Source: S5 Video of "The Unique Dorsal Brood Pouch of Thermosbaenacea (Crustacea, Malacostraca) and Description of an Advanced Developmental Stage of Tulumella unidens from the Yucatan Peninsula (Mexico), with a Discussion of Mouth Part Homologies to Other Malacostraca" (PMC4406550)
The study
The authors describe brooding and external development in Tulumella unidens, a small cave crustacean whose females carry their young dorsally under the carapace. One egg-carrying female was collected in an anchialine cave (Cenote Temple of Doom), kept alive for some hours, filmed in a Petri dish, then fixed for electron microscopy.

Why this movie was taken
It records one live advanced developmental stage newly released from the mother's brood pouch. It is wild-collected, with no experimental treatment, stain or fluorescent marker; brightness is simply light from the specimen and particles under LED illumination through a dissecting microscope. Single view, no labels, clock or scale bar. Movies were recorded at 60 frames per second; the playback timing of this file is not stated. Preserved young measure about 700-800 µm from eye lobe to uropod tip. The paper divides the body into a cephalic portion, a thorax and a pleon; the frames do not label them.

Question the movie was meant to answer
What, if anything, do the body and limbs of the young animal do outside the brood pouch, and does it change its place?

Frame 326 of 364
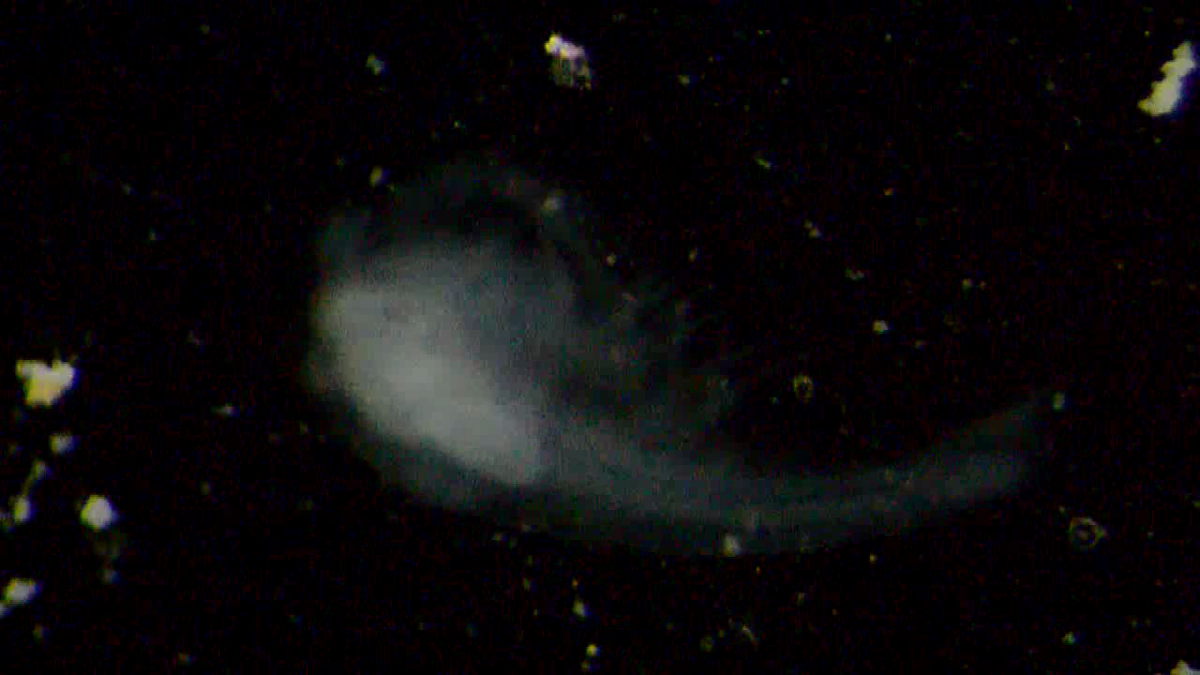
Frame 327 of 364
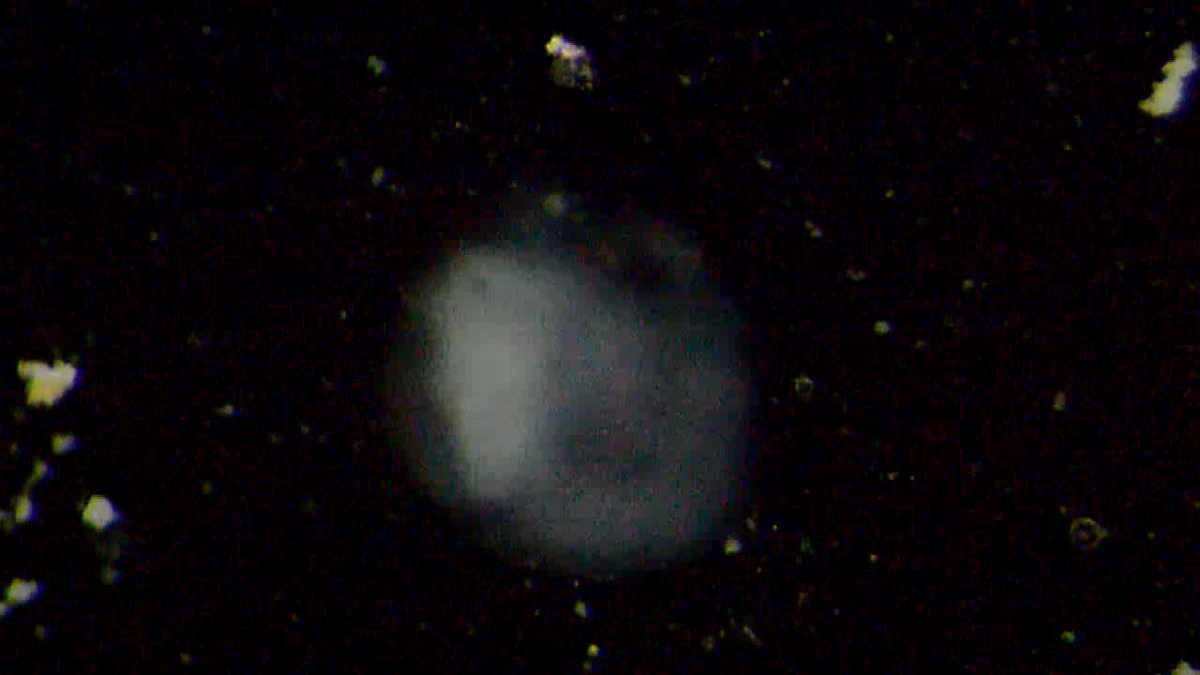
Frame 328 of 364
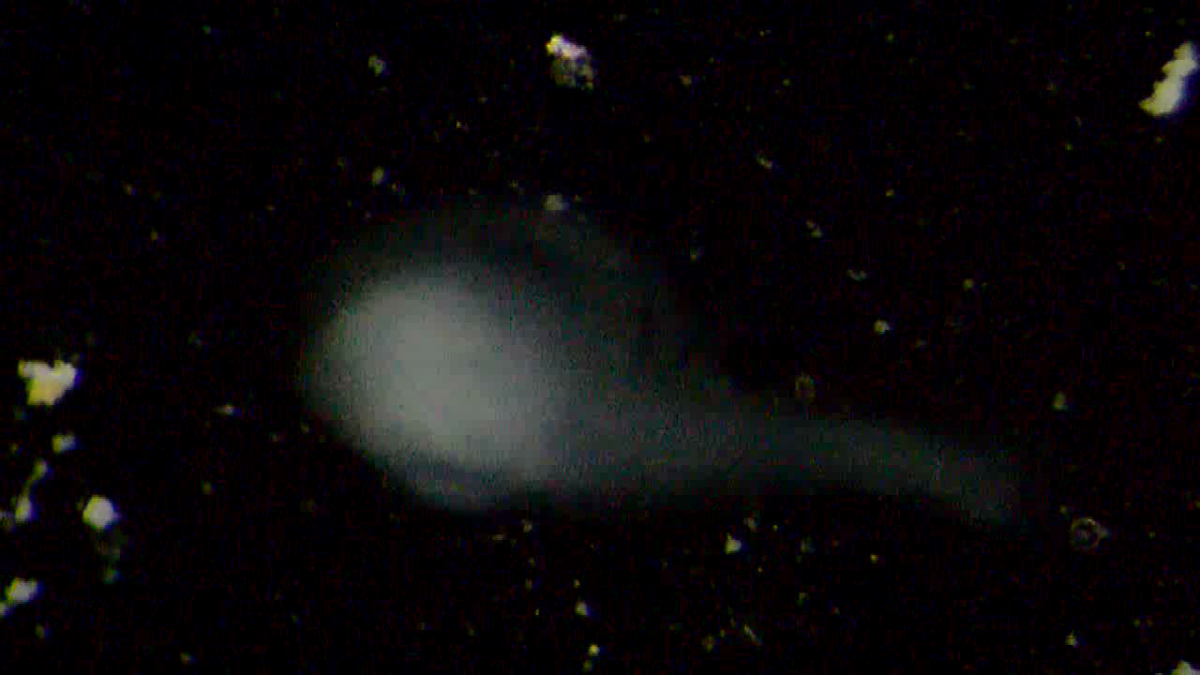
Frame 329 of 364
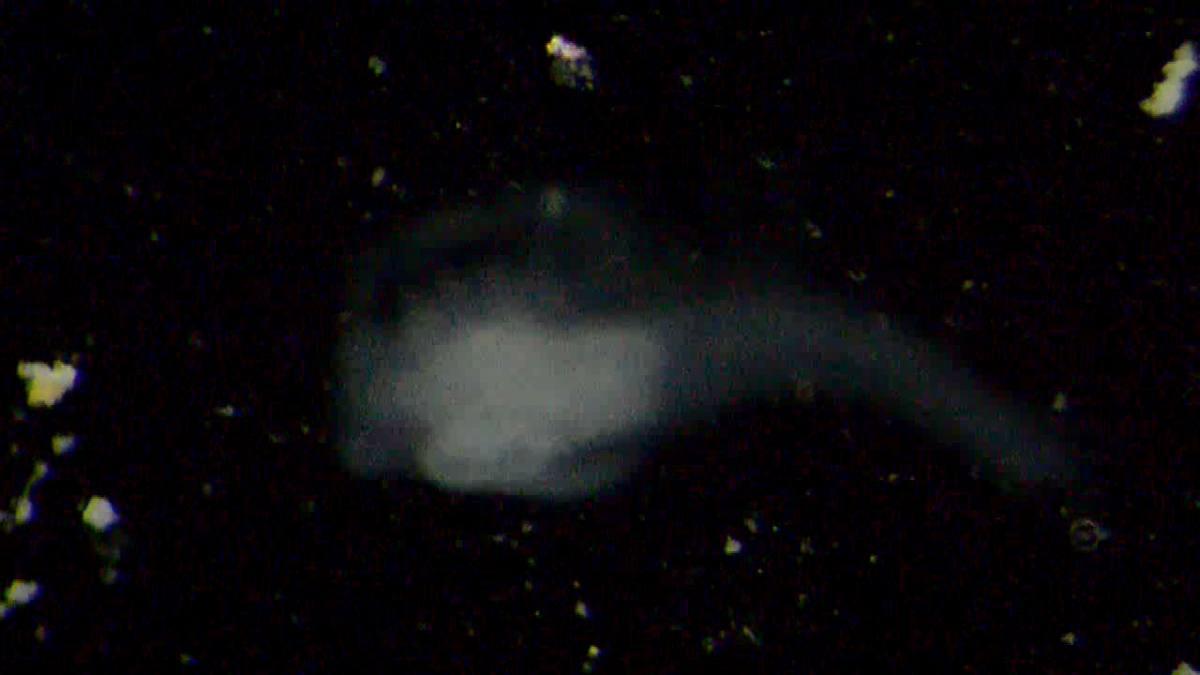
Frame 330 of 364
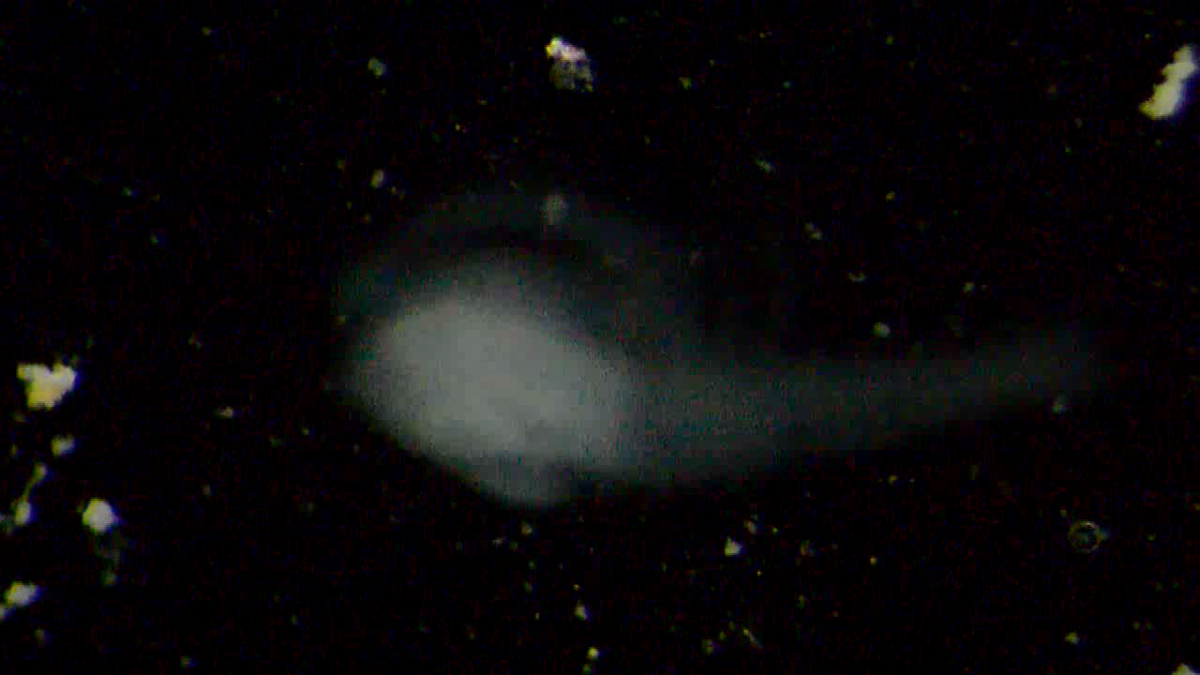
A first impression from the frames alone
A lasting tailward step follows the burst of body bends. Seen: the front of the body lies at nearly the same distance from the large debris at frames 1 and 301, but about a tenth of body length farther tailward at frame 364. The pleon tip has moved the same way, at least as far. Frames 1, 301 and 364 all show the animal fairly well focused, so a focus-related shift is a poor explanation. The debris barely moves across frames 326-332, so a dish jolt does not explain the step either. Established: tail-flips push other malacostracans backward. Inference: the young moved itself, a simple form of backward escape before it swims. Water movement at the animal's own depth is not excluded.

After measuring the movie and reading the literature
Fast bends leave a cave-shrimp young shifted tailward
In one film of one newly released young of a tiny cave crustacean, which its authors call unable to move around, a single burst of very fast body bends ends with the animal about a tenth of its length farther tailward; whether the bends pushed it there is likely but untested.

First, the limits: this is 1 burst in 1 animal in 1 movie. The deciding tests (tracers at the animal's depth, a still young as control, repeats) cannot be run here. The shift is seen; its cause is inferred.

Young thermosbaenaceans develop in a chamber on the mother's back. The source paper filmed an advanced young after release and concluded that such young bend the hind body slowly but are 'incapable of moving around'. Its Fig 1I shows only a slow uncurling.

The movie holds one event the text leaves out. After one slow curl and uncurl lasting about 270 frames, the animal passes within five frames (326-331) from extended to fully curled, straight, bent the opposite way and nearly straight again. With frames registered to the large debris, the yolk region then lies 77 px and the front edge 51 px farther tailward, 7-10% of a 735 px body. The pleon tip moves the same way, 75-95 px. A whole-animal fit gives 68 px tailward, 26 px upward and about 12° of rotation. The step lasts to the end.

Handling and focus do not explain it. Debris shifted under 3 px. No other 6-frame window moves the yolk region more than 30 px, and the largest dish jolt moved the animal under 20 px relative to debris. Focus did not change at the step.

The slow cycle is an internal comparison, of one: the animal returned to within 2-6 px along its axis.

Several measurements cut against a tidy story. The animal had shifted about 40 px across its axis before the burst, partly at dish jolts, so it lies loose, and the first reader's 'same distance' at frames 1 and 301 is true only lengthwise. About 14 px tailward and 30 px upward were added slowly afterwards. At frame 328, after the first curl has opened, the head is back where it started; the gain appears across the reverse bend and recovery. The usual picture, in which abdominal closure drives the animal backward, as in krill and crayfish, is thus not demonstrated. A search for mid-water tracers was inconclusive.

Self-displacement by fast bending is the best reading (about 70%). 'Escape' is unsupported: no stimulus is seen. Backward movement by rapid flexion is ordinary among malacostracans. What is left as new is a small instance in one Tulumella brood-stage young, not found in print. It qualifies the paper's sentence slightly. No other movie shows a free young.

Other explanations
1. Posture, roll and straightening about a fixed point (about 14%). For: rotation of about 12° and a 50 px longer chord. Against: front edge, yolk and pleon tip all move the same way by 51-95 px; elongation alone would push the head the other way.

2. Water flow or a dish or camera jolt (about 10%). For: the animal is loose and shifts by up to about 20 px at some jolts. Against: debris moved under 3 px in the burst; the largest jolt shifted the animal under 20 px; specks outside the animal show no common displacement. Those specks are mostly floor specks, so a current only at the animal's depth is not excluded.

3. Focus or oblique-view parallax, including a change in height (about 5% for the step). For: shifts of roughly 10-20 px occur elsewhere without a bend, some during focus changes, and the slow 30 px upward drift afterwards may be rising. Against: focus was constant across the step and focus-matched frames 301 and 363 keep the shift.

4. A hidden cut at 326-332 (about 1%). Debris position is continuous to 1-2 px per frame; dropped frames cannot be ruled out.

Pushing on water and pushing off a nearby surface both count as self-displacement here and cannot be separated.

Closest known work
Nearest opened: PMC10068603 (passages), adult Antarctic krill; rapid abdominal flexion drives the animal backward, up to 17 body lengths/s. Same: fast body flexion and tailward displacement in a malacostracan. Differs: adult, Re 1800-11,000, thrust from closure; here a yolky brood stage, a tenth of a body length, gain seen after the first curl.

PMC11288282 (passages opened): crayfish tail-flip; flexion gives thrust, re-extension gives a smaller downward force, no ground effect found. Relevant to re-extension and to pushing near a surface; much larger animal.

PMC13472170 (passages opened): cites the source for dorsal brooding and manca-like hatchlings; no movement data in those passages.

PMC4241991 (search opening only): Purcell's scallop theorem; a lead for why slow reciprocal bending gives no net motion.

PMC4406550 (opened): same animal; states no locomotion.

Left as new: one event of a fast bend burst with a lasting small shift in a thermosbaenacean brood stage. Seven searches found no such report, but the older Thermosbaena and Tethysbaena papers it cites were not read.

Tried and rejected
Dish jolt, camera shift and focus as sole causes were measured and rejected for the step. Pure straightening about a fixed point was judged unlikely. A simple tail-flip account in which the first ventral curl does the pushing was rejected: the head is back at its start at frame 328. Automatic tail-tip edges were unreliable in some frames (e.g. 331, and frame 1 at the low threshold of) and were not relied on there. A search for mid-water tracers using blurred spots was inconclusive: 39 of 101 moved over 4 px across the burst vs 23 of 98 in the no-burst control, with large scattered mismatches and no common direction in the listed examples (median 0, -1 px); it neither shows nor excludes local flow. Speck matching between 320 and 326 failed because focus changed. Motion peaks in S2 and S3 were not traced to young and are not used. Other frame-difference peaks viewed in S5 (frames 94-97, 128-131, 311-314, 349-352) show no fast bend, so the burst count is one.

